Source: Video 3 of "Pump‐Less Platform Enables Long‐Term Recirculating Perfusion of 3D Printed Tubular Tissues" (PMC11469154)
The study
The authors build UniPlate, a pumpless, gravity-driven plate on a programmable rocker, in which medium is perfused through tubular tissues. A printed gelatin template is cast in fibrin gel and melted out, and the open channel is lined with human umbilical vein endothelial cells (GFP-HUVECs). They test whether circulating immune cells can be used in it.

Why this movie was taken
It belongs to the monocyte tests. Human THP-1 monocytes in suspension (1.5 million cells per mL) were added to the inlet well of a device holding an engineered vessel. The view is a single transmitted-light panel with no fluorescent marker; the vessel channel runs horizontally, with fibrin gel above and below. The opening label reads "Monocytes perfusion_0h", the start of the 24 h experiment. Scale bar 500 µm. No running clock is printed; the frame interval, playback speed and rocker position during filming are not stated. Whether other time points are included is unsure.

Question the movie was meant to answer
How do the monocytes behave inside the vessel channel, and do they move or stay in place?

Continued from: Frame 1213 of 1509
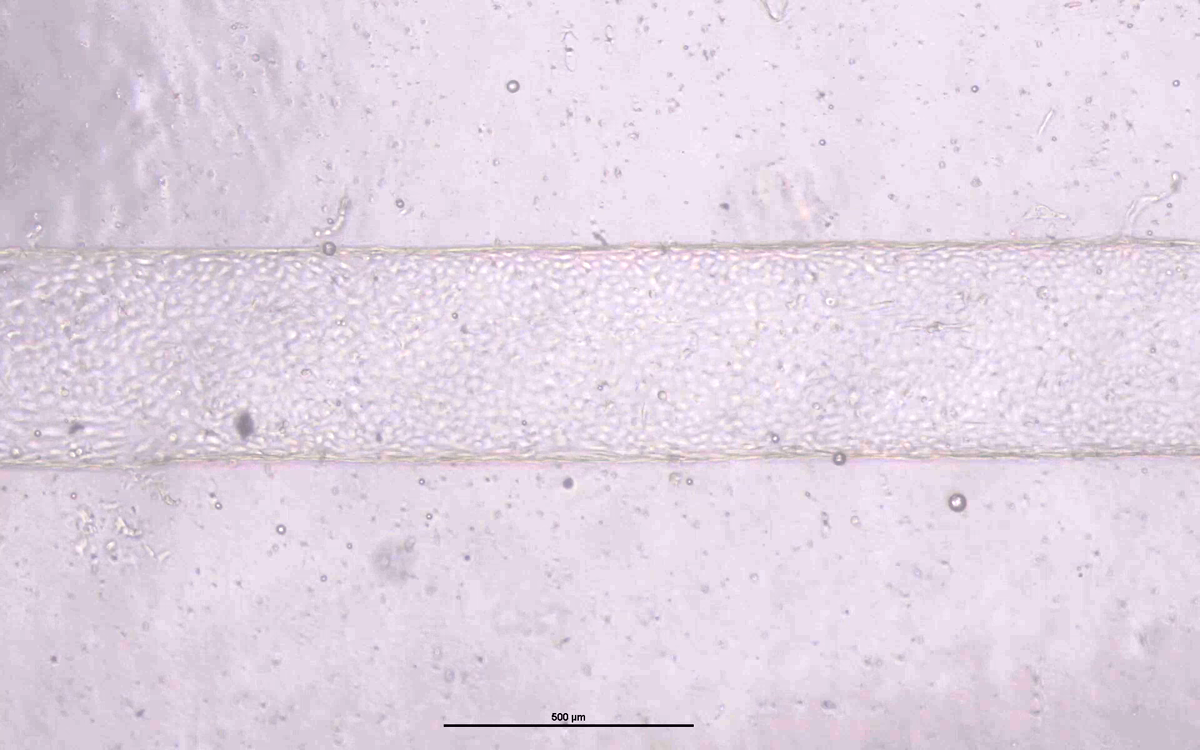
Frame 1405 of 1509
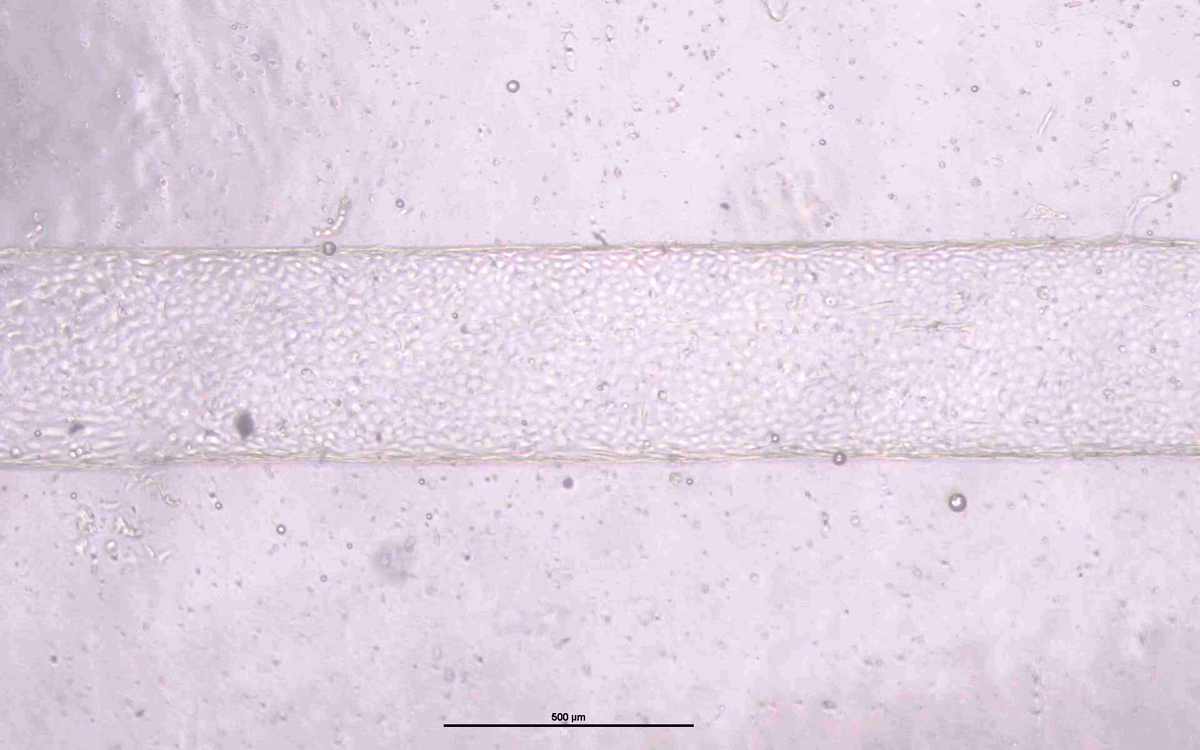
THP-1 cells keep passing downstream and the endothelium still gains no lasting ones. About six are in view at a time, up to fourteen. Midstream cells advance about 0.33 mm per frame and wall-side cells roughly half that, and none remains at one spot between views. The HUVEC lining, dark clump and probable sprouts keep their places.

Most small fixed bodies over the lining show no crawling. The one near the upper wall, which had been creeping downstream, moves no more than about 2 µm here. In other work, monocytes patrolling healthy vessels crawl at about 9–10 µm per minute [PMC8485030]. A stop-and-go attached cell is therefore possible, as is a loosely held body tugged by flow, and without a clock the two cannot be separated. No body is seen crossing the wall into the fibrin, so this recording gives no evidence of transmigration.

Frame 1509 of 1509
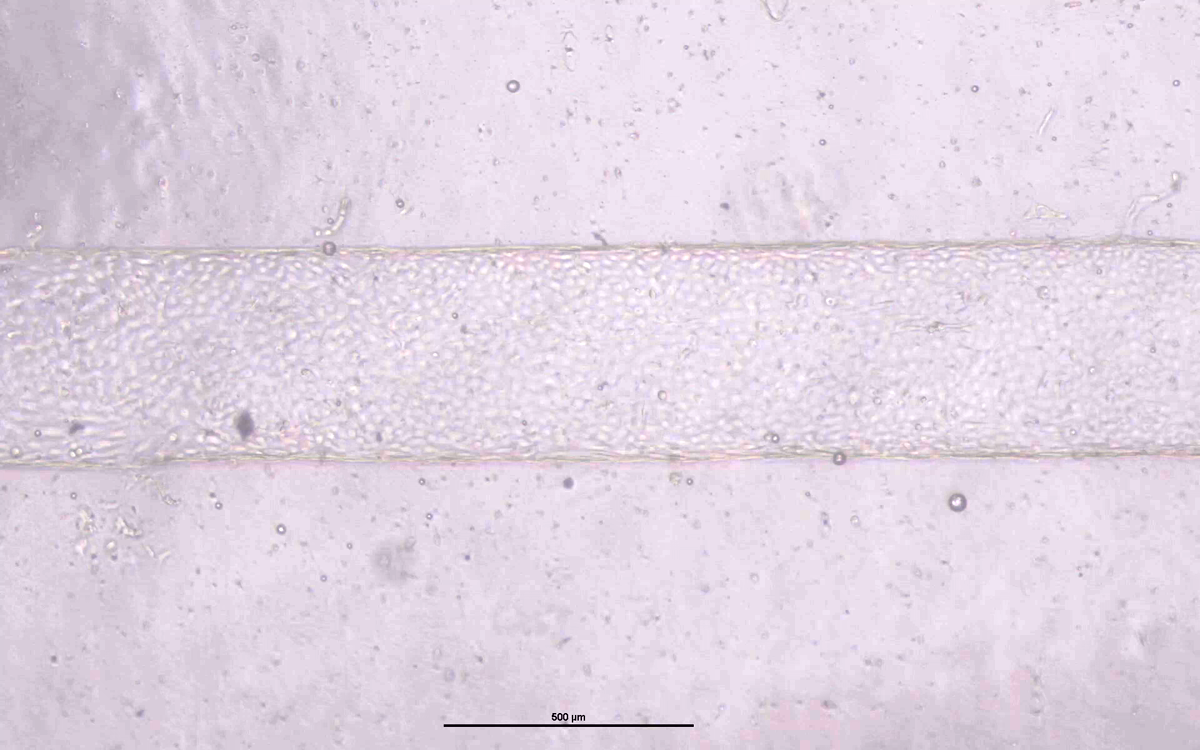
THP-1 cells are still passing through the lumen without being held, and the endothelium ends the recording much as it began. About six moving bodies are in view at a time, spread across the channel, and those that can be followed all move downstream. Midstream cells advance about 0.33 mm per frame and wall-side cells well under half that. The larger fixed bodies, walls and probable sprouts stay put.

Overall, the movie shows monocyte-sized bodies that move rather than stay, in one direction throughout, with no visible build-up, clogging or entry into the gel. If it plays at an ordinary video rate in real time, it covers about a minute, and midstream cells travel about 8 mm per second. That is the order expected for this channel at the roughly 37 µL/min reported for the same plate at a 15° tilt [PMC11973944]. On that scale even wall-side cells move at millimetres per second, much too fast for rolling or firm arrest. The movie says nothing about adhesion later in the 24 h.

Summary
A HUVEC-lined channel through fibrin carries medium driven by the rocker's height differences. THP-1 monocytes added at the inlet travel with that flow unless endothelial adhesion molecules capture them. The recording is labelled 0 h at its start. With no clock or frame interval, its events can only be placed by frame number.

From frame 1 to 1509 the endothelium stays continuous, and the probable sprouts, dark clump and most fixed bodies keep their places. Throughout, about seven sharp round bodies of monocyte size are in view at once (about 1–19), with a dense pulse near frame 1141. All that can be followed move from the dark-clump end toward the far end, at about 0.3 mm per frame in midstream and 0.1–0.2 mm beside the walls. No attached cells visibly build up and none is seen entering the gel. This fits monocytes carried past a probably resting endothelium. In other work, unstimulated HUVECs likewise held few monocytes under flow, whereas TNF-treated ones quickly captured more [PMC13403075]. Adhesion molecules were not measured here.

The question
The monocytes move through the channel rather than stay. Nearly 300 short tracks through three successive views run downstream and none upstream, so flow does not reverse in this recording. No moving body is seen to stop, and comparing frames 1, 637, 1213 and 1509 shows no build-up, clogging or settled layer. One-way transport fits the reported rocker cycle of 5 min forward perfusion and 10 s return [PMC11973944], if filming fell within a forward phase.

True speed depends on the unstated playback rate. At ordinary real-time video rate, midstream cells would move about 8 mm per second, the order expected from flow rates reported for this plate, and even wall-side cells would be too fast for rolling. The passing bodies are unlabelled, though their size and free suspension make THP-1 cells very likely. Some stationary bodies could be monocytes attached before filming. Nothing here shows what happens later in the 24 h. A later study in the same plate, with a tumour spheroid beside the vessel, found that monocyte adhesion grew over days of recirculation [PMC11973944].

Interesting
1. Most HUVECs away from the walls look short and oval, with little alignment along the vessel. Shear in this plate, about 0.4 dyn/cm² at a 15° tilt [PMC11973944], is below the 1.7–10 dyn/cm² at which HUVECs aligned over two to four days elsewhere [PMC9483120]. Confidence is moderate, since outlines are unclear. Staining VE-cadherin and actin after culture at several measured shears would test this.

2. A few bodies at the lining shift slowly. A small one near the upper wall creeps about 19 µm downstream over the movie, and a dark sliver near the centreline appears after about frame 460 and moves some 25–30 µm upstream before stopping near frame 870. They could be attached cells crawling, dragged material or moving strands; the upstream shift is not simple drag. Confidence in identity is low. Labelled monocytes and GFP imaging in depth would decide, and would also show whether the short branched structures entering the fibrin are endothelial sprouts.

3. Far fewer moving bodies are visible than the roughly 500 expected in this stretch at the inlet concentration. Fast midstream cells are seen sharply, so blur is not the main reason. Many cells may lie outside the plane of focus, or may settle in the inlet well. Confidence is low. Labelled cells imaged in depth and outlet counts would separate these, with TNF-treated endothelium as a positive control for capture.

